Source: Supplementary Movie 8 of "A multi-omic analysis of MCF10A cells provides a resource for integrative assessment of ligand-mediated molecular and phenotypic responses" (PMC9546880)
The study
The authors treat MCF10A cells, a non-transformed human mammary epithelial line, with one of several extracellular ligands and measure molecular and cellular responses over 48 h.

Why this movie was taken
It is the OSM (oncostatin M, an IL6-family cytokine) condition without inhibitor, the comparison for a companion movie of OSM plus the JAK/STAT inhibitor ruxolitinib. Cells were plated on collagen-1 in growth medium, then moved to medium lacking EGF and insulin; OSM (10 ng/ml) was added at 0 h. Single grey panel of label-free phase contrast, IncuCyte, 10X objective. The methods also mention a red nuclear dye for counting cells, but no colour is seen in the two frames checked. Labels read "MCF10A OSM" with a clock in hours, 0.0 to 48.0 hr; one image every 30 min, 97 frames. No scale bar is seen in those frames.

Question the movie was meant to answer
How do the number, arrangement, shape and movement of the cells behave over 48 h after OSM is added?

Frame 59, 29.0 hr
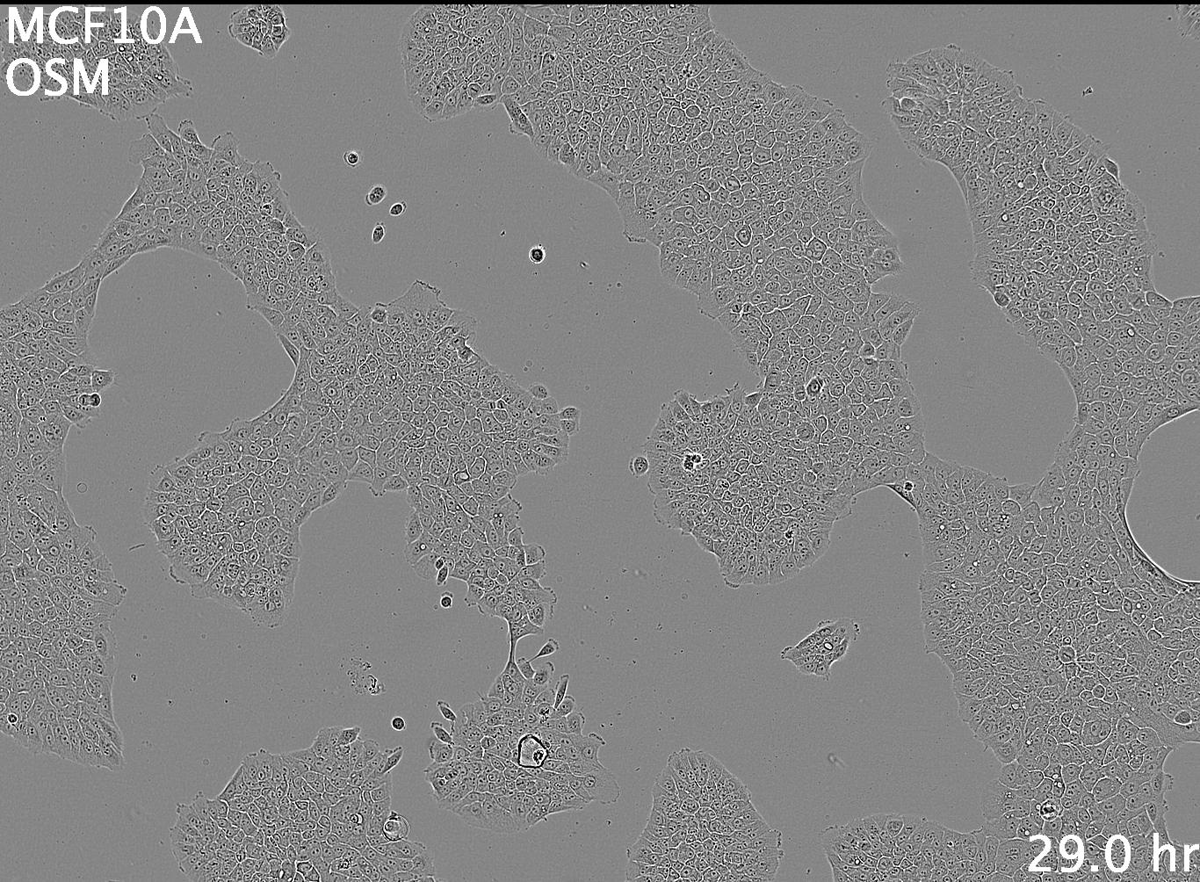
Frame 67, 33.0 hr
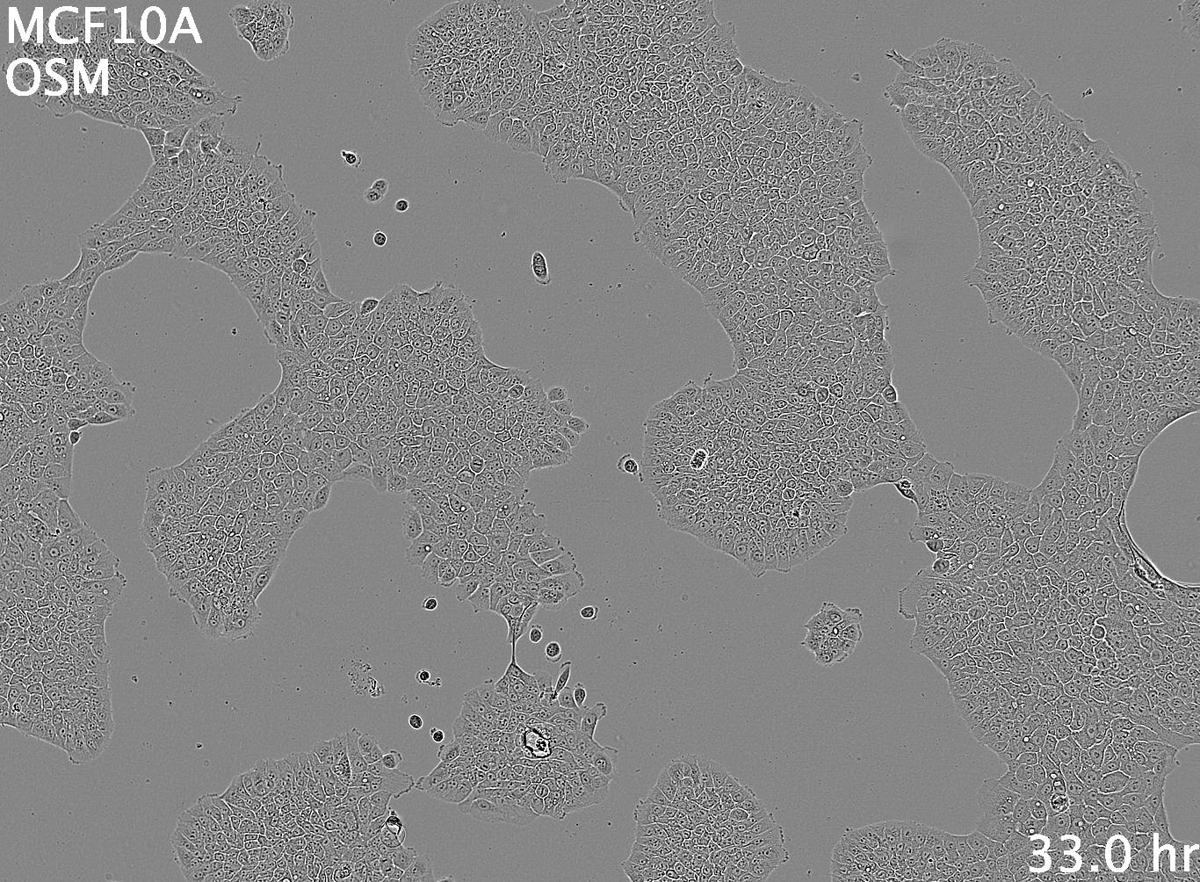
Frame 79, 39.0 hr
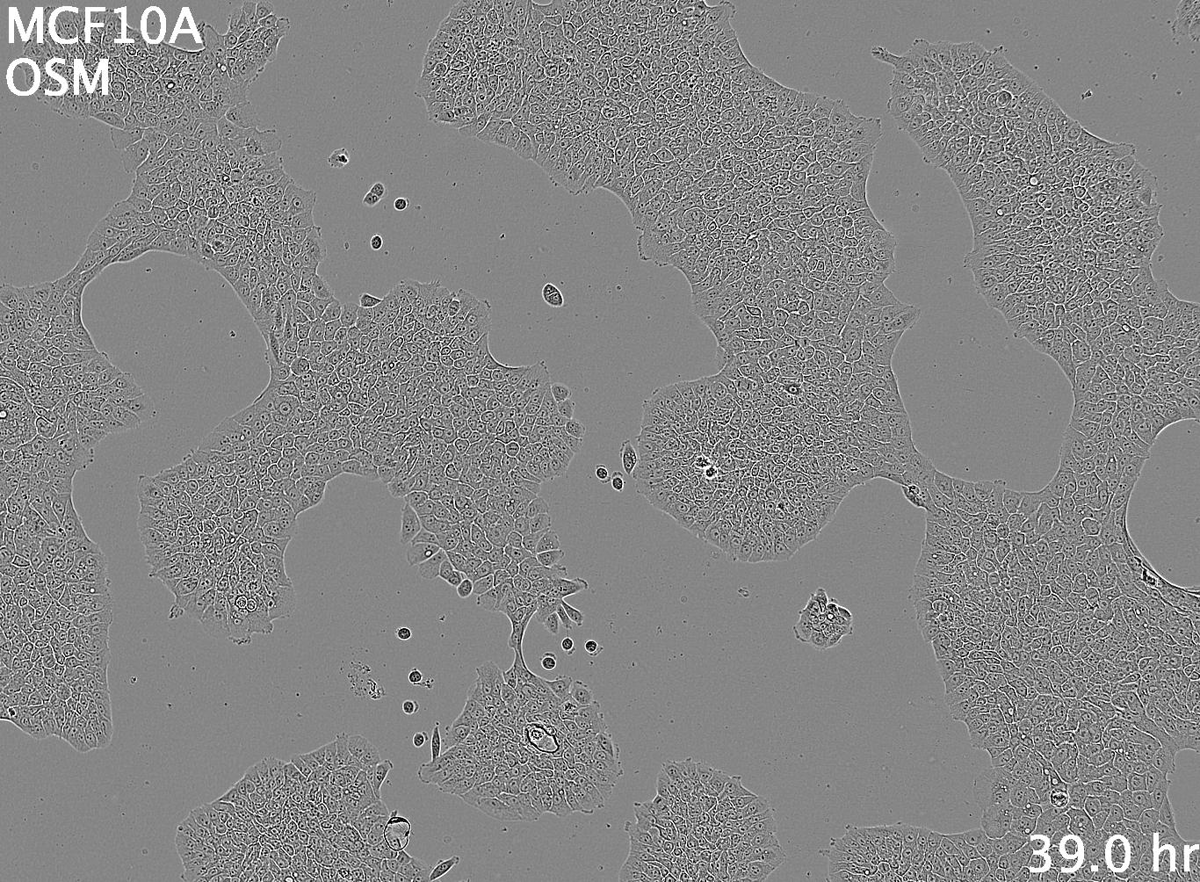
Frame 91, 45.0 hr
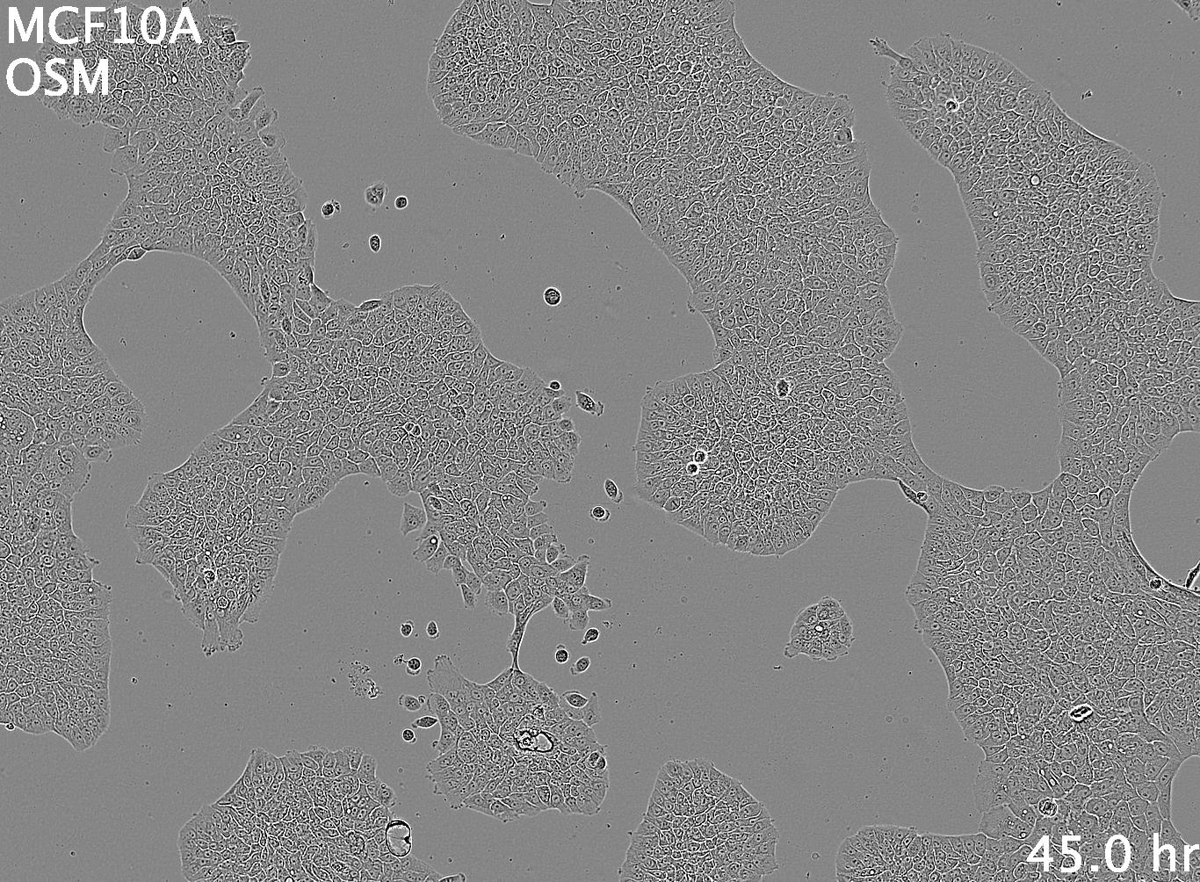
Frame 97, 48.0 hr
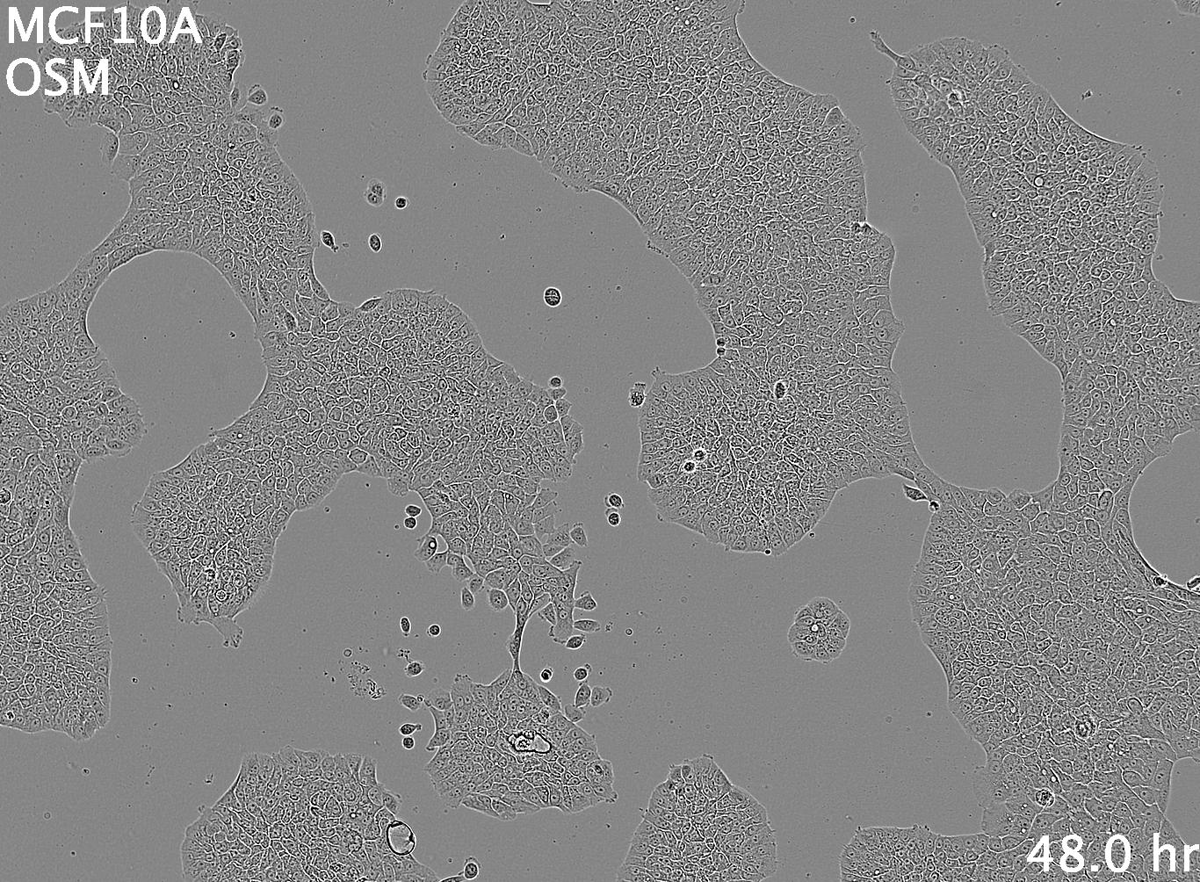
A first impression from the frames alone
Loosening occurs at several margins of one connected sheet, while neighbouring sheets stay smooth. Seen: the summary called this one site, but the contact sheets show more. Spindle, teardrop and round cells separate around the bridge (from about 30 h), along the upper-left strand's right margin (from about 35 h), on the left-central island's right margin, and late along the upper border of the upper-left sheet (45-48 h). The upper central and right-hand sheets share the same medium and keep smooth, sealed edges. Inference: a uniform OSM effect would not divide the sheets this way. The left-hand sheet may contain a less cohesive lineage (partial EMT-like or weak-cadherin cells), or its lobed shape may load its edges more. Known: MCF10A can take on mesenchymal-like states, and IL6-family signalling can promote EMT-like change in other mammary cells, so compaction and shedding under one ligand would be worth explaining.

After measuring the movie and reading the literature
A few cells peel off at one neck
While oncostatin M packs mammary epithelial cells into smooth sheets, about four cells in a row were seen to peel off beside one narrow neck between two islands and round up; the claim that a whole left-hand sheet loosens is mostly not borne out.

Tests that could not be run come first: the second OSM movie was refused, no lineage of every loose cell was traced, and no force or adhesion was measured. All that follows is one field.

Oncostatin M gathers scattered MCF10A cells into smooth, dense sheets. The question was whether one connected left-hand sheet comes apart at several margins while others stay sealed.

One site is clear. At the thin neck between the left-central and lower islands, about four edge cells on one shoulder turn outward, stretch, lose contact and round up in sequence at 29-35.5 h. More teardrops form on both flanks of the upper tip up to 48 h, and some free cells divide. The image is stable over these frames.

The wider claim mostly fails. Release had begun by 17-18 h, and that cell later touched the lower island again. The upper strand's margin counts zero from 33 to 39 h, then gains two or three teardrops near its top; the loose cell below was already free and moved toward the strand. The island's right margin has no net gain. Upper-gap cells were isolated early, and one had left the upper central sheet.

Per edge length, the two groups were alike until about 28 h and then differed (6.4 v 1.7 per 1000 px at 36 h; 9.2 v 3.0 at 48 h), chiefly because the right group cleaned up. The neck supplies 14 of 29 left cells at 36 h and 20 of 40 at 48 h. Without the neck and the upper gap, roughly 2.0 v 1.7 and 3.4 v 3.0 remain, so most of the sheet-wide contrast is this neck. These are occupancies and include mitoses and daughters.

What is seen is local release at one neck. Why it happens is untested. Geometry is my first choice, but a narrow junction in the right group does not visibly shed, teardrops at the upper strand lie elsewhere, and density gave no steady sign. A less cohesive subset and the nearby bubble stay open. With ruxolitinib, sampled frames show no such release, but cells there neither compact nor move much, so this is not a test of the cause.

The source paper describes tight clusters and its tracking drops objects under about five cells. OSM-induced detachment is known in mammary tumour cells, and OSM collective migration in MCF10A. What is left is a small addition: live single-cell release beside compaction in a non-transformed line. Lineage tracking in replicate OSM wells with cadherin staining would decide between place and cell type.

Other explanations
(a) A less cohesive clone or subset, about 0.2. For: freed cells stay round and divide, one stays apart after passing the central sheet, and neighbours peel in sequence. Against: no marker or lineage; the central sheet also released a cell; one released cell touched an island again. (b) Local effect of the refractile bubble/debris in the lower island, about 0.15. For: close to the shoulder where release was best seen. Against: teardrops on the upper tip and strand have none beside them. (c) Leftover unattached cells and daughters as the main account of loose-cell counts, about 0.15: true for the upper gap, excluded for the right shoulder. (d) OSM-driven EMT-like change, about 0.05: no evidence here, and the field-wide response is compaction. (e) Drift or splicing: excluded for the main events.

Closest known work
Nearest opened: PMC6001163 (by keyword): OSM raises detachment of 4T1.2 mouse mammary tumour cells 100-fold by day 8 and cites earlier detachment and EMT in human breast tumour lines. Same ligand, related outcome; differs in tumour cells, bulk count of floating cells, no site. PMC13720081 (by keyword): OSM collective migration in MCF10A; same cells and ligand, clustering, no shedding passage found. What is left as new: about four viable cells seen leaving one margin during compaction in a non-transformed line, one field. Search only, not opened: PMC12485869 (preprint of the latter), PMC12496203, PMC6110746, PMC12884785.

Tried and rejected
Std-mask object detection missed loose cells; the dark-blob detector that replaced it finds visible loose cells but also mitoses and bubble edges. Density/texture proxy at loose v smooth edges: no steady sign. Cross-movie motion differences unusable because of contrast and registration. Replicate OSM movie refused. Sheet-wide loosening rejected as stated: outside the neck and upper gap little contrast remains (arithmetic on).

